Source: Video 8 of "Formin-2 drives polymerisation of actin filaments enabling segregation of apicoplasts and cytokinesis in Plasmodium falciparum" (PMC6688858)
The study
The authors express a fluorescent actin-binding chromobody in the malaria parasite Plasmodium falciparum, growing in human red blood cells, to follow filamentous actin (F-actin) in live parasites, and test the role of Formin-2 (PfFRM2), a predicted actin nucleator.

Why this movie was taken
It compares live parasites with and without induced deletion of the pffrm2 gene. All are the LoxPpfFRM2/CBEME line, in which rapamycin activates DiCre recombinase to excise the floxed gene. Ring-stage parasites were treated for 4 h and imaged 40 h later. Left panel: DMSO (control). Right panel: RAP (rapamycin; PfFRM2 cKO). Green is CB-EME, the actin chromobody fused to the emerald fluorescent protein, which binds F-actin. Many parasites are in each field. Scale bar 5 µm according to the caption. The methods give 1 s intervals for such imaging; the caption says time is shown in seconds, but no clock is visible in the frames supplied, so the total duration is uncertain.

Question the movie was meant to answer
How do the distribution and dynamics of the chromobody signal inside the parasites compare between the two treatments?

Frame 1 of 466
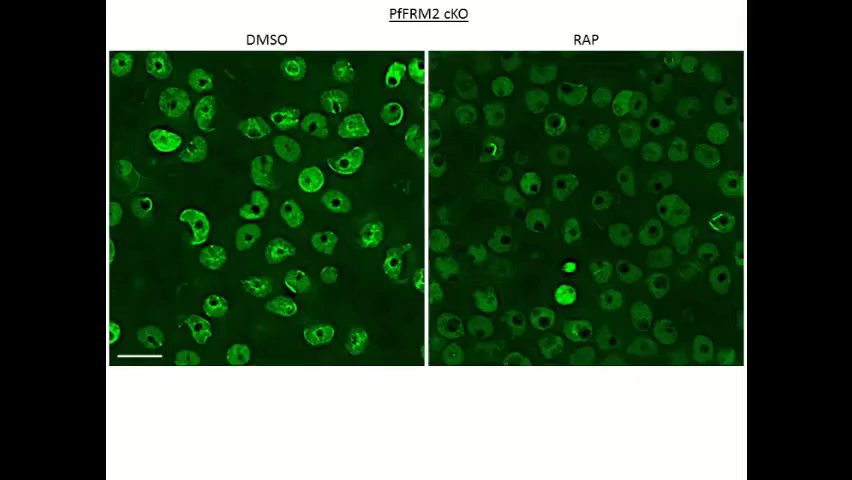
Each glowing body is a *P. falciparum* parasite growing inside a red cell, whose own cytoplasm is unlabelled and nearly invisible here. The parasite makes a chromobody that binds F-actin: bound probe marks filaments, while unbound probe fills the cytosol as an even haze. The dark hole in most parasites is probably the food vacuole, whose membrane keeps out the cytosolic probe; in brightfield views from the same study, dark haemozoin pigment lies in such holes. Malaria parasite actin forms short filaments that fragment readily and need nucleation to start (PMC5610305), so a network should depend on continual nucleation, the job formins such as PfFRM2 are predicted to do. Deleting *pffrm2* tests whether that network needs this nucleator.

In the DMSO parasites a network is already assembled. Many have filaments spreading through the cytosol, bright rims around the vacuole, and thick arcs along the periphery; some carry signal into tapering protrusions. Most RAP parasites instead hold dim, even probe around the vacuole, as expected if few filaments are available to bind. The loss is not uniform: a few RAP parasites keep bright arcs, bars or clumps, perhaps because they escaped excision or use another nucleator. Two very bright, compact bodies could be unhealthy cells or high expressers. Overall brightness also depends on expression, so filament structure is the safer comparison. A single frame cannot show turnover. The scale bar is probably nearer 10 µm than 5 µm, since parasites in separate red cells lie only about 0.6 bar lengths apart.

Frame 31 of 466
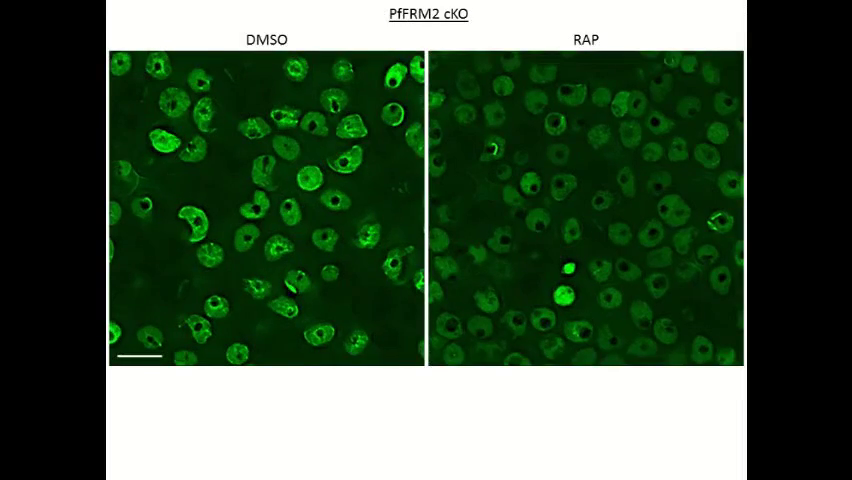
In the DMSO parasites, the fine filaments are being remodelled while the larger actin structures hold: branching strands within several parasites change pattern, but the thick peripheral arcs and vacuole rims mostly stay where they were. One plausible reading is that individual filaments turn over quickly while bundles last, either because they are stabilised or because subunits are replaced in place; the chromobody cannot distinguish these, and small movements through the focal plane could also alter fine strands. One crescent-shaped parasite becomes more evenly curved, with bright signal along its outer edge. Cortical actin might help shape it, but rolling within the red cell could look similar.

Most RAP parasites show no new network; their probe stays dim and diffuse. The few bright arcs and bars persist, with only slight changes in angle or outline, so these exceptional structures are not momentary flashes. This supports reduced filament assembly without PfFRM2, though not a complete absence of F-actin across the treated population.

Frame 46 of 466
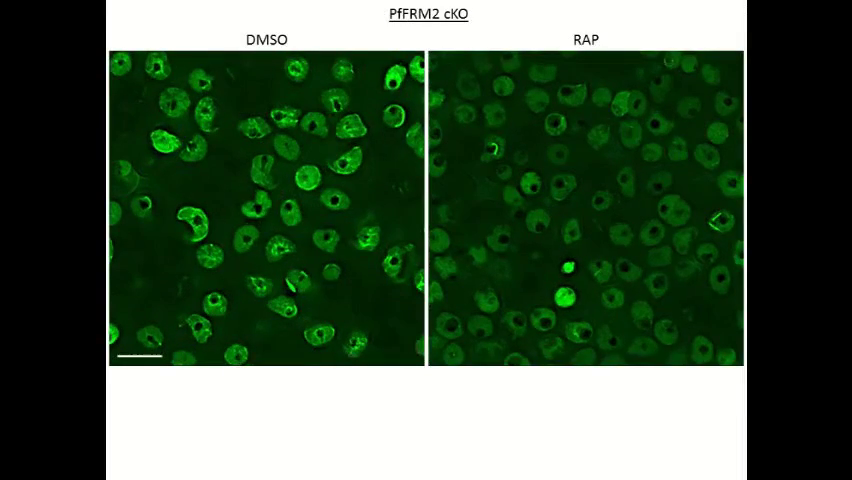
The DMSO parasites keep their overall actin architecture while the finer parts continue to shift. Interior strands brighten, fade or change pattern in several networked parasites, but the thick peripheral arcs and the short, bright bar at one parasite's edge stay in place. The network therefore looks like a steady state, with local remodelling and no net growth or collapse. The crescent-shaped parasite keeps its curve and its bright outer edge with only small outline changes, so there is still no evidence that cortical actin is actively bending it.

Most RAP parasites remain diffuse and nearly featureless, and no new network appears. In one exception, the bars beside the vacuole now form a sharper angle. They may have rotated into focus as a unit, since stiff bundles would keep their straight shape, but reassembly is also possible. Neither population dims noticeably, so bleaching during this interval does not explain the missing filaments.

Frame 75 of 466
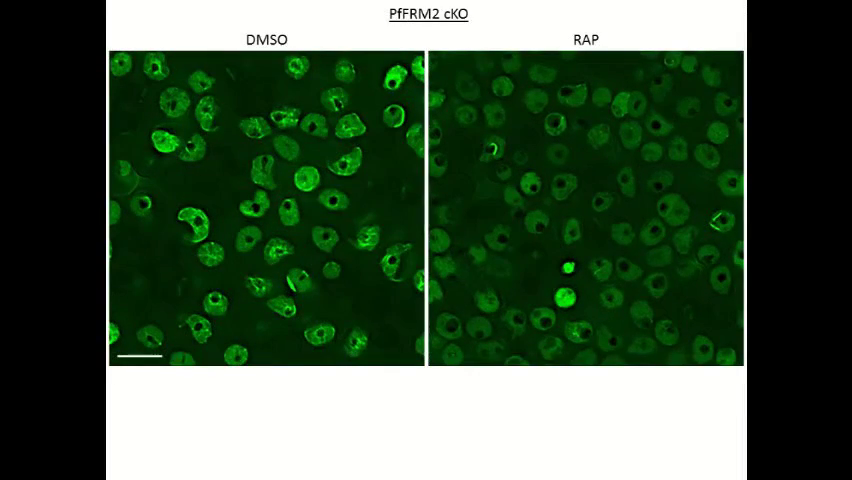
The DMSO parasites keep remodelling their actin, and the fine extensions at their edges take part. At the edge of the group, a parasite that already reached away from its vacuole on one side, with a faint process below, now shows that lower process as a sharp, chromobody-lined tail. A brush-like parasite beside it begins to show a fine spur at its lower edge. Cortical F-actin may push out or support such extensions, but rotation or a shift in focus could also sharpen them. Elsewhere, interior strands rearrange, and an elongated parasite shows clearer signal along both sides of its dark cleft. The crescent's rim and the short peripheral bar persist, so the large bundles still outlast the fine mesh.

These changes arrive in essentially one step between held images, probably 1 s apart as in clocked movies of the same study, so the path of remodelling is not resolved.

Most RAP parasites stay diffuse. The exceptional bars and arc beside the vacuoles persist with modest changes in shape, so structures without a surrounding dynamic mesh appear comparatively stable.

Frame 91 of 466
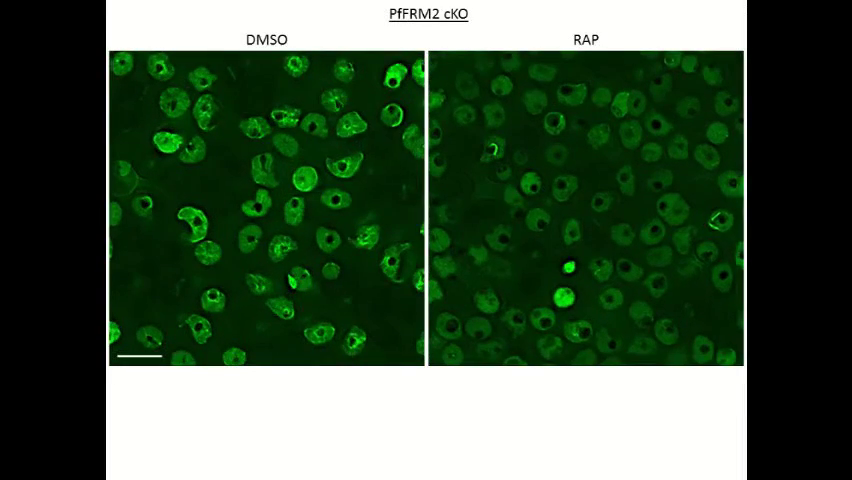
The DMSO parasites keep reorganising F-actin both inside and at the cell edge. One angular parasite loses some interior mesh while its peripheral rim becomes clearer, which could reflect filaments turning over inside while cortical actin is retained, or a slightly different optical section. A neighbouring parasite draws into a more pointed shape around a more obvious vacuole, its edge still lined with chromobody. Cortical actin might support this change, but tilting could also produce it.

The short peripheral bar widens by more than half, with no gain in length, into a bright wedge, so the earlier reading of it as a fixed bundle was too strong. It may be a sheet or cortical patch seen at changing angles, or a structure gaining filaments. The crescent's rim and the drawn-out parasite's extensions persist, so its sharpened lower tail was not momentary.

Most RAP parasites remain diffuse. Their rare hooked and angled structures persist without spreading into a network, so the contrast in remodelling holds.

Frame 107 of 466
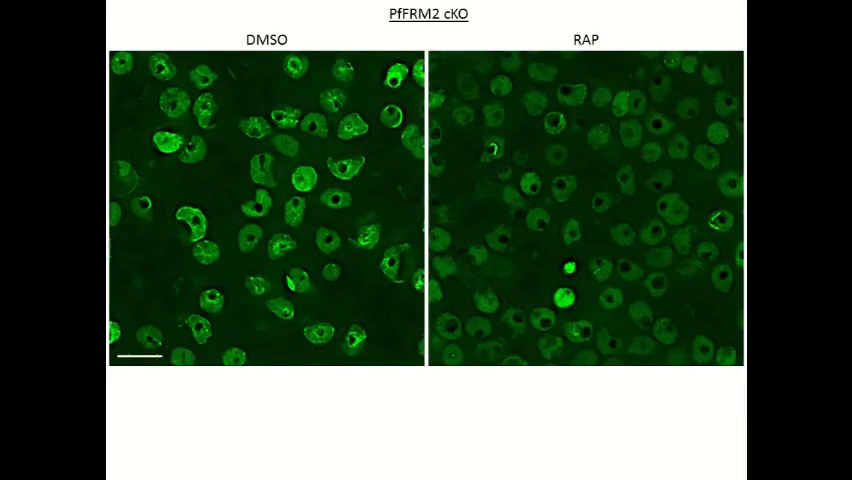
The DMSO parasites keep redistributing F-actin without gaining or losing the network overall. In a small parasite low in the group, two short parallel strands now meet at their lower ends as a U-shaped loop, and the ragged side of the body draws in so that it looks rounder. New filaments could have closed the loop, or existing bundles could have bent or been carried together; parasite tilt cannot be excluded. The brush-like parasite keeps the fine bundle that reaches out from its lower edge, so that extension was not momentary.

The bright peripheral wedge has a leaf-like form, with almost no change in width or length. This pause does not fit steady addition of filaments; it suits a sheet or cortical patch that has stopped turning for now. The crescent keeps its bright rim with only a slight change in outline, and the drawn-out parasite keeps its extensions.

Most RAP parasites stay diffuse. Their rare hook and angled bars persist with little change, so there is still no sign of network recovery.

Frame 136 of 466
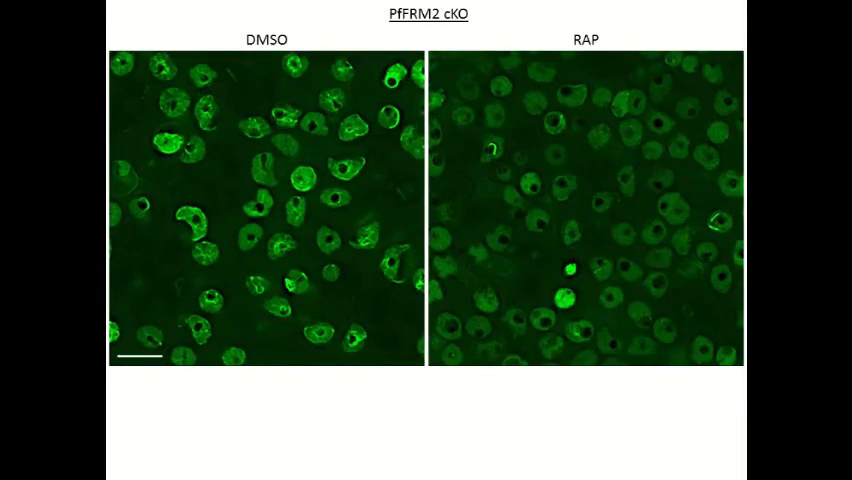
The DMSO parasites are still rearranging F-actin, most clearly where the peripheral patch broadens. It is now at its widest so far, nearly three times the width of the bar it resembled at the start, with little change in length and a dimmer spot in its middle. A flat sheet or bundle array swinging into the optical plane would do this; splaying of filaments or new assembly is also possible. A separate bright arc on the far side of the same parasite, beside its vacuole, has been there from the start and stays in place. The vacuole beside it also keeps roughly the same position, which argues against the whole parasite rolling over.

The brush-like parasite extends a clearer bundle from its lower edge and a fainter point above. Actin and cell shape change together here, although rocking of the parasite could do the same. The crescent's rim and the drawn-out parasite's extensions persist, so remodelling remains local.

Most RAP parasites stay diffuse. Their rare hook and angled bars keep their basic arrangement, so these residual structures persist without seeding a mesh.

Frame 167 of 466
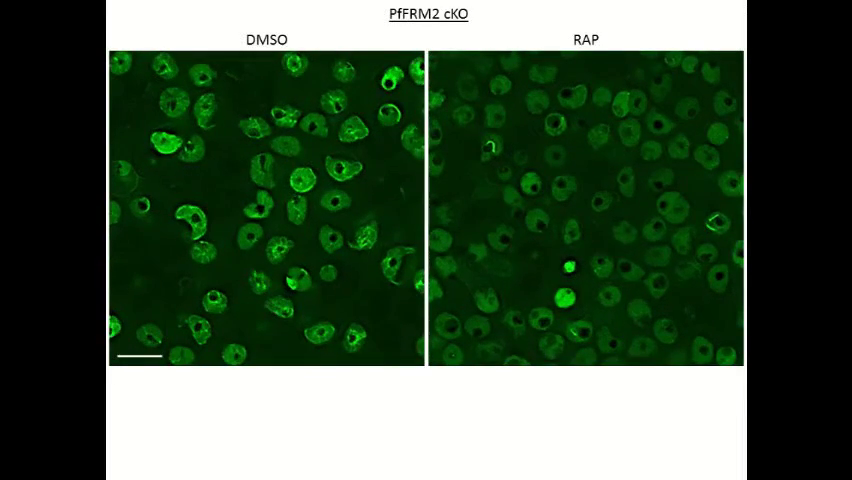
The DMSO parasites continue local F-actin turnover or rearrangement within a network that is neither growing nor collapsing. The small parasite replaces its looped filament with separate bright clumps beside an opening dark cleft, and its upper end draws into a short point. Filaments breaking and reassembling would do this, as would bundles being gathered or tilted until they are seen end-on. The mesh-filled parasite near it keeps strands around its vacuole, which becomes more distinct, so a changing orientation probably contributes there.

The peripheral patch stays broad at its parasite's edge, and the separate arc beside the vacuole persists too. Both structures therefore hold their sites, probably at the cortex, though slow turning of a sheet remains possible. The brush-like parasite's lower bundle reaches farther from the body. The crescent's rim and the drawn-out parasite's extensions persist.

Most RAP parasites remain diffuse. Their hook and angled bars change only slightly, so residual F-actin endures without the wider reorganisation seen in controls.

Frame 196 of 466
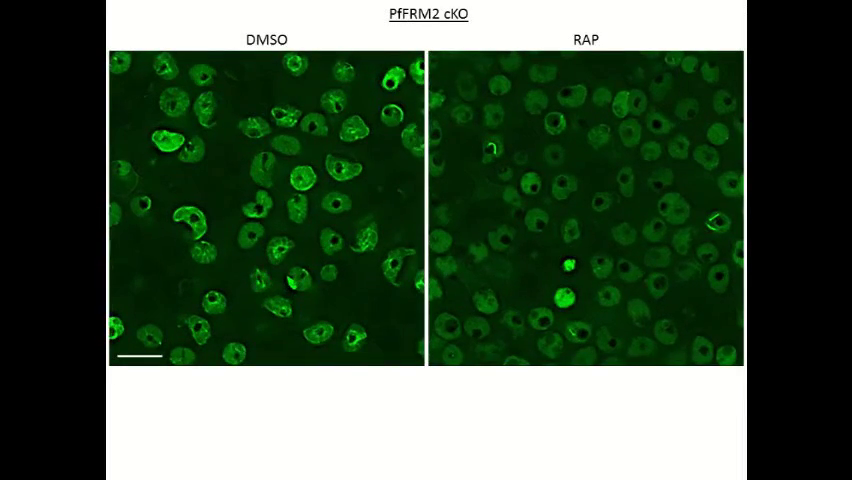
The DMSO parasites keep redistributing F-actin between interior strands and the cell edge. The bright, speckled parasite near the edge of the group becomes a smoother oval with a clearer rim, and the elongated parasite below the centre loses much of the distinct filament that crossed its cytoplasm. Filament loss inside with retention at the cortex would explain both, but a small tilt could also expose a different section. The mesh-filled parasite keeps its strands around an open vacuole.

The crescent keeps its bright rim, length and width as it turns by about ten degrees, so its new look is better explained by turning within the red cell than by a change of shape. The peripheral patch begins to narrow at the same edge without losing length, which suits a sheet turning back toward edge-on at an anchored site.

Most RAP parasites remain diffuse. Their hook and angled bars barely change, again suggesting residual F-actin that is stable rather than part of a remodelling network.

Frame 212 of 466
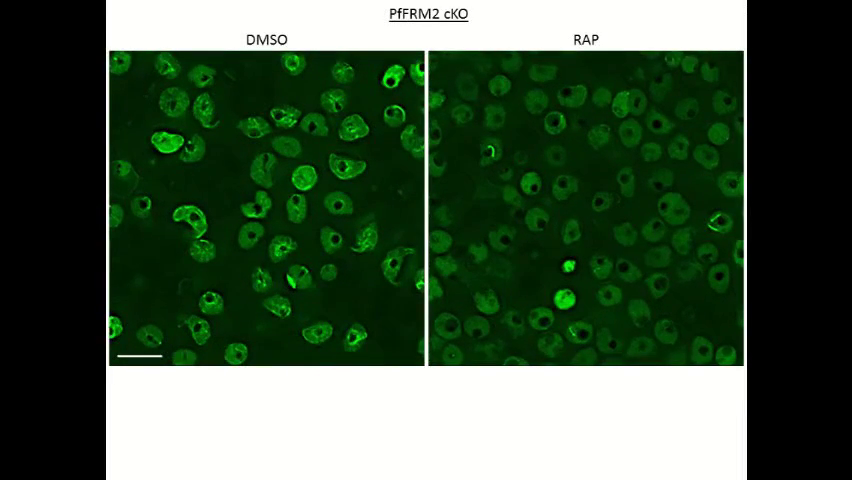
The DMSO parasites again change F-actin most visibly at the cell edge. One parasite in the upper part of the group has carried a short, curved tail at its lower end from the start, and this chromobody-lined tail now stands out farther from the body. Cortical actin could be extending or supporting it, or the tail may have swung further into focus. The bright round parasite keeps its rim while the dark patch inside it fades, as a slight turn or shift in focus would produce. Such changes are not shared by their neighbours, which fits uncoordinated events in separate cells with no field-wide trend.

The crescent keeps its rim and dimensions. The peripheral patch narrows a little more at its parasite's edge, while the separate arc beside the vacuole stays, again suggesting a cortical anchor.

Most RAP parasites remain diffuse. The hook and the angled bars shift only slightly, so residual F-actin can move or bend without building a mesh.

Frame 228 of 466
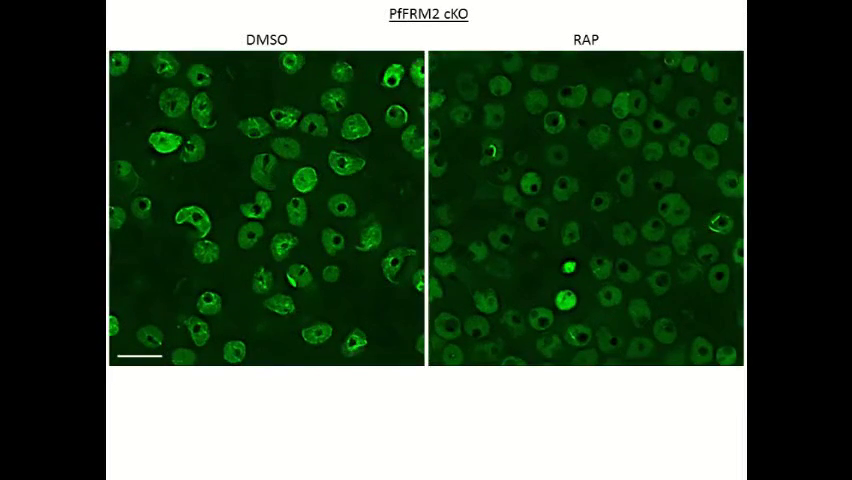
The DMSO parasites keep remodelling F-actin without a net gain or loss of structure. The crescent looks like a differently posed hook, but its length, width and continuous chromobody rim are essentially unchanged while its long axis has turned by about ten degrees more. Turning of the whole parasite within the red cell is therefore the better reading, and there is no evidence that cortical actin is bending or narrowing it. The bright round parasite does change outline, becoming slightly drawn out and angular with signal along its edge. The brush-like parasite's strands look less splayed, but the bundle sweeping from its lower edge persists.

The chromobody-lined tail on the upper parasite is still there, so its extension was not a momentary flash, although this does not show whether it grew or swung into focus. The peripheral patch narrows again at the same position, consistent with a cortical anchor.

Most RAP parasites stay diffuse. The hook and angled bars barely change, so residual filaments persist without rebuilding a dynamic mesh.

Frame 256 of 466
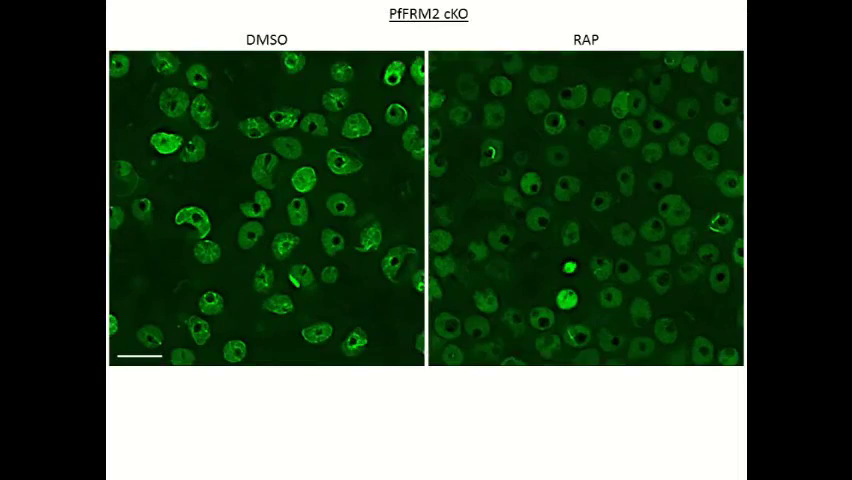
The DMSO parasites change only locally, and the peripheral patch holds the narrow, straight form to which it has returned, much as it looked at the start. Having gone from bar to broad patch and back at nearly constant length, it is best read as one cortex-anchored sheet or bundle array seen in changing forms, rather than as steady filament growth; turning and reversible bundling remain hard to separate.

The brush-like parasite's lower bundle now sweeps out as a longer curve, so a projection that has persisted through several images is still being reshaped or moved into focus. The tail on the upper parasite persists. A dim parasite at the field's edge has shown a fine curved outline beyond its body since the start; its constancy suggests a static boundary rather than an active actin extension. The crescent keeps its pose and bright rim.

Most RAP parasites stay diffuse. Their hook and angled bars hardly change, so residual F-actin again persists without a remodelling mesh.

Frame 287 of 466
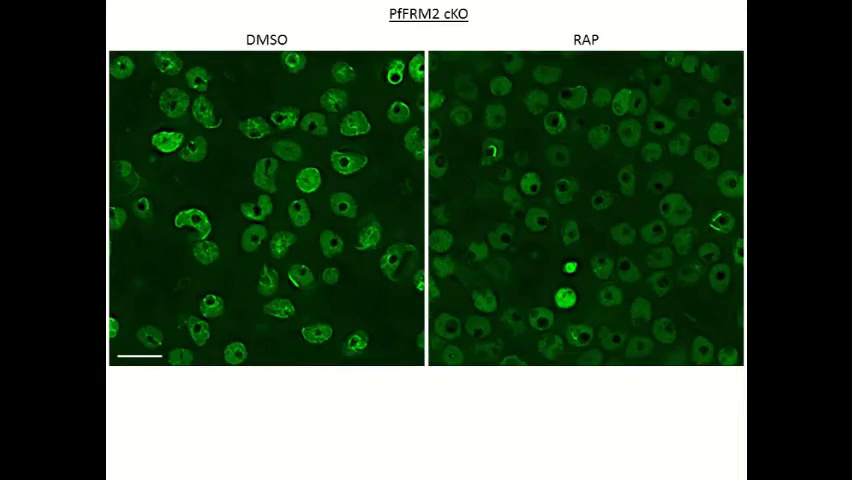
The DMSO parasites keep moving F-actin between the vacuole rim, cytosol and cell edge. A bright parasite near the group's upper edge has carried signal around its food vacuole throughout, but this now stands out as a sharply defined chromobody ring, with the rest of its body narrowed beside it. Actin may be gathering around the vacuole, although rotation could bring an existing shell into profile.

The small parasite in the lower part of the group draws its filament-lined upper point out further, while the brush-like parasite's lower bundle shortens but persists. Actin and outline change together here, but which drives the other is unresolved. The peripheral bar thins to about the width it had at the start, so its thickness remains variable. The upper parasite's tail reaches a little farther, arguing against progressive retraction.

Most RAP parasites stay diffuse. The hook and angled bars persist with little change, so these residual structures still do not spread into a mesh.

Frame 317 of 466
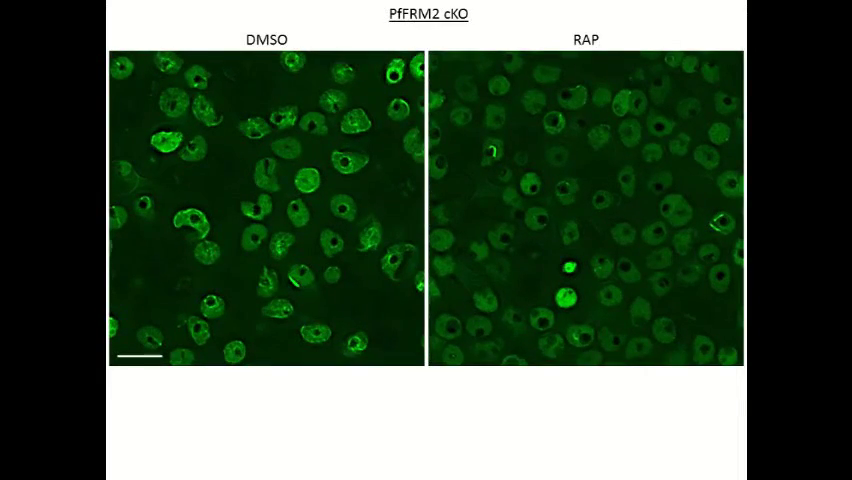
The DMSO parasites show mostly persistence, with one recent change partly reversing. The parasite with the sharp chromobody ring around its food vacuole now shows a broader body beside that ring, which argues against actin steadily gathering around the vacuole and favours reversible reshaping or rotation.

The peripheral bar stays thin and straight at its parasite's edge, so the structure can rest in this form as it rested in the broad one. The crescent keeps its length, width, pose and bright rim, with no sign of active bending. The small parasite's filament-lined point persists, as do the drawn-out parasite's extensions and the upper parasite's tail. Projections of this kind therefore last longer than the interior strands, perhaps because their filaments are bundled, though the probe cannot show whether subunits are being replaced.

Most RAP parasites stay diffuse. The hook and the angled bars hold their arrangement, and no mesh forms around them.

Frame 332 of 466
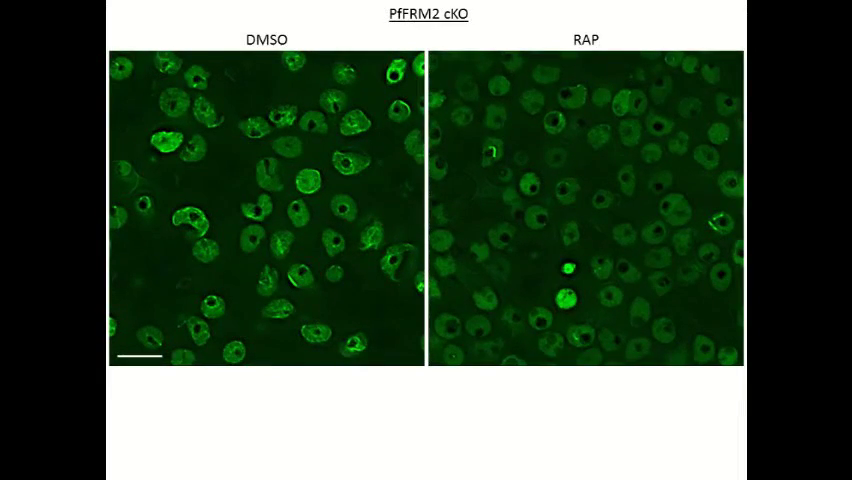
The DMSO parasites continue small, local changes in F-actin and outline. The small parasite in the lower part of the group loses part of its filament-lined point, so that protrusion is at least partly reversible. Loss of cortical actin support could shorten it, but slight rolling could hide it. The elongated parasite near the centre of the group changes differently, its lower end curving out beside the dark cleft without any obvious new bundle there, so shape change need not accompany visible filament gain. The crescent keeps its form and rim. The peripheral bar stays thin at its parasite's edge, again suggesting a cortical anchor, and the drawn-out parasite keeps its extensions.

Most RAP parasites stay diffuse. In the parasite with paired bars, both bars turn in the same direction by roughly ten degrees and stay straight, which fits rigid bundles carried as a unit better than separate disassembly and regrowth. The hook persists, and there is still no mesh.

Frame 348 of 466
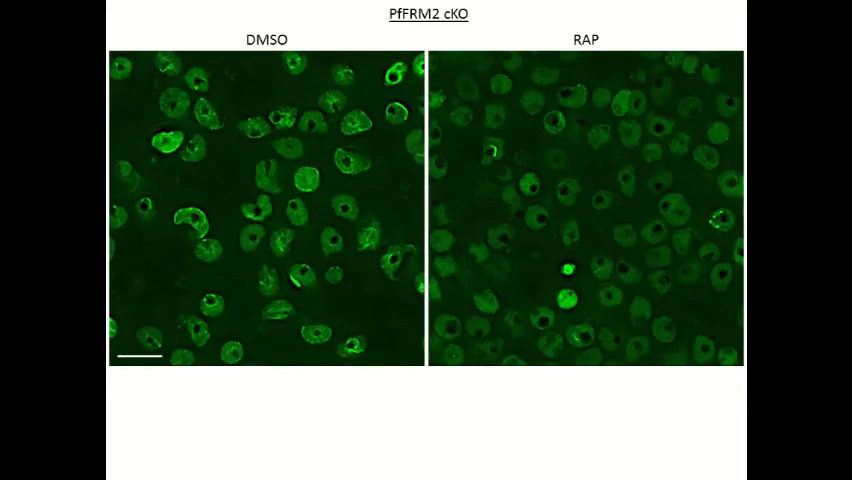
The clearest change is in a RAP parasite: its residual F-actin, a pair of angled bars for much of the movie, now appears as four bright spots joined by fainter signal, one at each end of the two bars. The arrangement beside the vacuole is otherwise kept. The filaments may have condensed toward the bar ends, or the bars may have tilted or slipped partly out of focus. Either way, residual F-actin can change form after rapamycin treatment, although this parasite may have escaped excision. The hook in the other parasite persists, and most RAP parasites stay diffuse, with no mesh forming.

The DMSO parasites keep remodelling locally. The thin peripheral bar thickens slightly at the same edge, again fitting a cortical anchor. The bright round parasite becomes squarer, with a smoother interior and signal along its edge. The upper parasite's tail is fainter and lies closer to the body, through retraction or rotation. The elongated parasite's cleft lengthens, so its vacuole region or orientation is changing too.

